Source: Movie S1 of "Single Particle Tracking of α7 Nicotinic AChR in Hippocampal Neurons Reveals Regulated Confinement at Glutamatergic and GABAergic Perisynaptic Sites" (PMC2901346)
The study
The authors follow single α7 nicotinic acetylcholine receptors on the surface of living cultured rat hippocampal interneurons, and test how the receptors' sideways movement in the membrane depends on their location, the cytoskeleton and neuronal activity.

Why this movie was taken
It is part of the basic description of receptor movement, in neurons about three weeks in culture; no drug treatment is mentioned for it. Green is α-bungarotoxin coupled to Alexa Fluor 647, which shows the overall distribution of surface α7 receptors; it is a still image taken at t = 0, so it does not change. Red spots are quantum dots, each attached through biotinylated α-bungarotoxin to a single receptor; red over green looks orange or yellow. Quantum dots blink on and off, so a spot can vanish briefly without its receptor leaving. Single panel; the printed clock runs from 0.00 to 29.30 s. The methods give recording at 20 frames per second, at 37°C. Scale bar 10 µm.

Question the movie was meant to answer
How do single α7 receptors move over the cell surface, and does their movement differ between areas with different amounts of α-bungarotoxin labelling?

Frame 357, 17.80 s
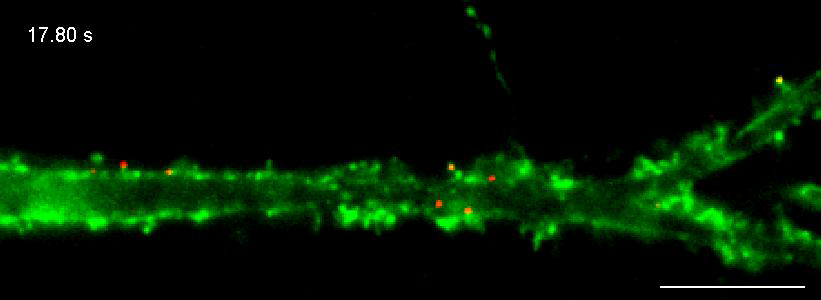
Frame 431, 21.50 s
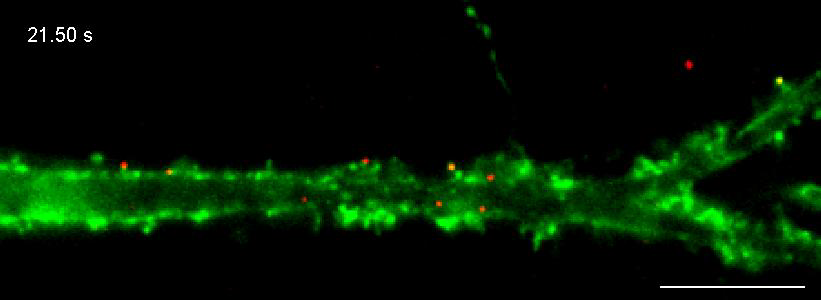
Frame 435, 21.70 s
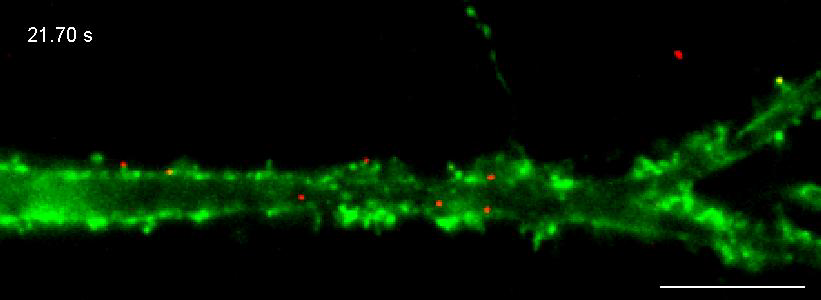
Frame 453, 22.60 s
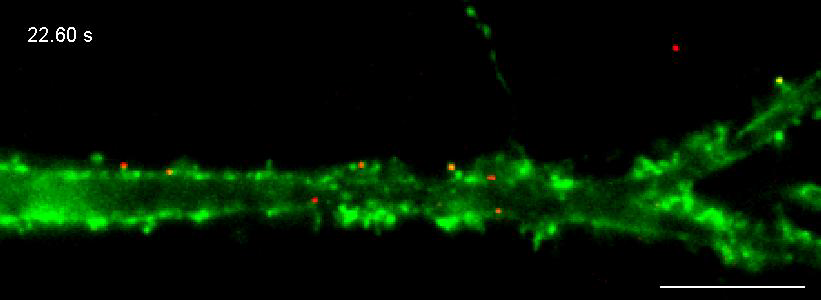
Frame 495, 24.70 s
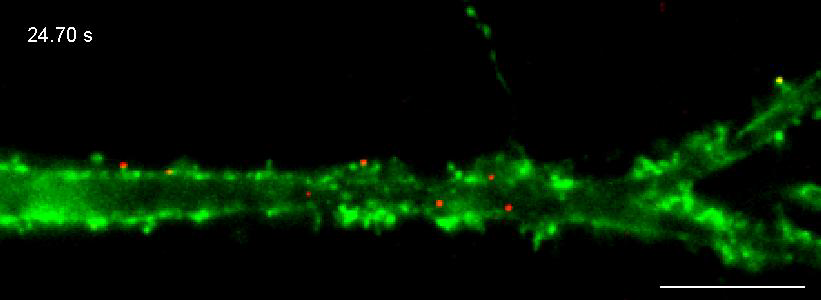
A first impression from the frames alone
A 3.6 µm outward burst in 0.35 s is too large for the diffusion coefficient estimated for the same path. Seen: the dot lingers dimly beside the upper branch until about 20.7 s. It is then bright and about 3.6 µm farther out within 0.35 s, and drifts only about 1 µm back. With the notes' off-dendrite coefficients (about 0.8-1.4 µm²/s), one-dimensional diffusion predicts a typical displacement of roughly 0.75-1 µm in that time, so the burst is about 3.5-5 times larger. It is also about ten times typical motor speed. Possible explanations are intermittent fast diffusion, membrane flow or sway of the process, or a swap of identity with another dot near the branch. The companion lit at 20.05 s lies on a path heading toward the same region, and the dot changes from dim to bright during the burst. The notes call the motion diffusion without testing whether this step fits.

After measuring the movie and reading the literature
One receptor's dash strains simple random diffusion
One tagged receptor ran about 3.6 micrometres along a thin, unlabelled nerve process in a third of a second, a run that steady random motion at its own measured rate would seldom produce, though a single event cannot tell luck from a brief faster state.

Two receptors shuttle along two separate, unlabelled thin processes beside the upper branch. Around 20.7 s one of them dashed outward by 3.61 µm in 0.35 s. I find this in 1 of 2 off-dendrite tracks and once only. The dot is visible in every frame from 413 to 425, moves outward nine steps in a row, then drifts back by a little over a micrometre. Only one dot is lit on the path, the track is continuous, and the companion is on the other path. Immobile dots hold still, and there is no sideways sway. The brightening that suggested a swap belongs to the place: the path is dim near the branch all through the movie. So the first reader's observation holds.

Is the dash too big for the receptor's own diffusion? The test that speaks most against plain chance comes first. With the largest run left out of the diffusion estimate, in the data and in simulated tracks alike, chance gives so large a run in 0.8-1.2% of single tracks and 1.7-3.2% of pairs of tracks. The only two steps above 3 SD, of 212, lie three frames apart, which is rarer still, though that test was chosen after seeing them. On the other side, the motion as a whole looks Brownian: D about 1.1 µm²/s, a near-linear MSD, and the step-to-step correlation that shutter blur predicts. With D taken from the full track, chance is 1.5-5.5%, or 4-7% for the pair. The reader's comparison with a typical displacement overstated the case, because the dash is the largest of hundreds of windows and random tracks usually hold a 3.2 SD run.

I therefore rate the claim partly supported. A lucky run remains the simplest reading, at about even odds; a brief faster state or a short membrane flow is open. Neither cause is tested. The neighbouring dot moved outward over the same second, but the link is weak over the whole movie, and without a label lengthwise sliding of the process cannot be excluded. Movie S2 has no comparably fast dot.

The paper shows both paths in Figure 2D as time-summed traces and calls axonal receptors Brownian; it tests no single runs. Its tracker refused steps above 375 nm and dropped tracks under 100 frames; by my reading none of the 124 pieces of these two tracks would survive. Figure 6 plots no axonal D as high as 1 µm²/s. That the fastest receptors were left out is an inference from two dots.

Many fast axonal dots, filmed faster and with a membrane label, would settle the cause.

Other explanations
Brief faster state (patchy or intermittent diffusivity): about 30%. For: the only two steps above 3 SD fall together; D in the burst window is about 5 (a window chosen for being fast); D is lower near the branch (0.38 or less). Against: squared-step correlation shows no general clustering (lag 3: 0.16 with the burst, -0.07 without); one event.
Membrane or fluid flow along the processes: about 14%. For: the neighbouring dot also ran outward in about frames 401-424; steps of the two correlate (r = 0.22 at lag 3 to frame 448, no circular shift as large). Against: over the whole movie r = 0.15, p = 0.07; the neighbour's run is not unusual (p = 0.12; 0.48); the dot drifts back. Not tested: a flow marker.
Swap of identity: about 4%. A second dark dot on the same path would have to light up within a step as the first went dark; an earlier second dot on this path (frames 1-14) shows two can share it. Positions are continuous. Two-colour labelling cannot be done here.
Sway, drift or splice: about 1%; immobile dots, sideways offset and frame differences speak against it. The process itself is unlabelled, so lengthwise sliding of the process cannot be tested.
Motor transport: about 1%; about 10 µm/s is far above usual motor speeds (established knowledge).

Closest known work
Nearest: PMC2901346 (source, opened): same dots, called unconfined and Brownian, with fluctuating instantaneous D for slower receptors. Left as new: one measured 3.6 µm run tested against the dot's own D.
PMC3183067 (opened): quantum dots on membrane tubes and hippocampal neurites; axial displacement recommended, broad D with local heterogeneity reported on neurites; different probes, no burst analysis in the passages read.
PMC2825272 (opened): GABA-A receptors in growth cones, D 0.25-2 µm²/s, alternating diffusion and microtubule-dependent directed motion; microtubule growth there is 0.1-1 µm/s, far slower than this run.
PMC11580022 (opened): fast membrane tension propagation and flow in a neuronal terminal; no receptor bursts in the passages read.
PMC4987283 (opened): GABA-B receptors reach axon terminals by lateral diffusion.

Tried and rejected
Swap of dots (continuous track, one lit dot on the path). Sideways sway or drift (immobile dots, sideways offset). Dim-to-bright as a sign of a second dot (the path is dim near the branch all movie). Nine-step one-way run as unusual: p = 0.47. Flow shared by the two dots: weak, fades over the full movie. Neighbour's run as a second burst: p = 0.12. Earlier outward run on the same path as a repeat: 2.1 SD, ordinary. My first conclusion, that chance clearly suffices: weakened by the leave-out test.

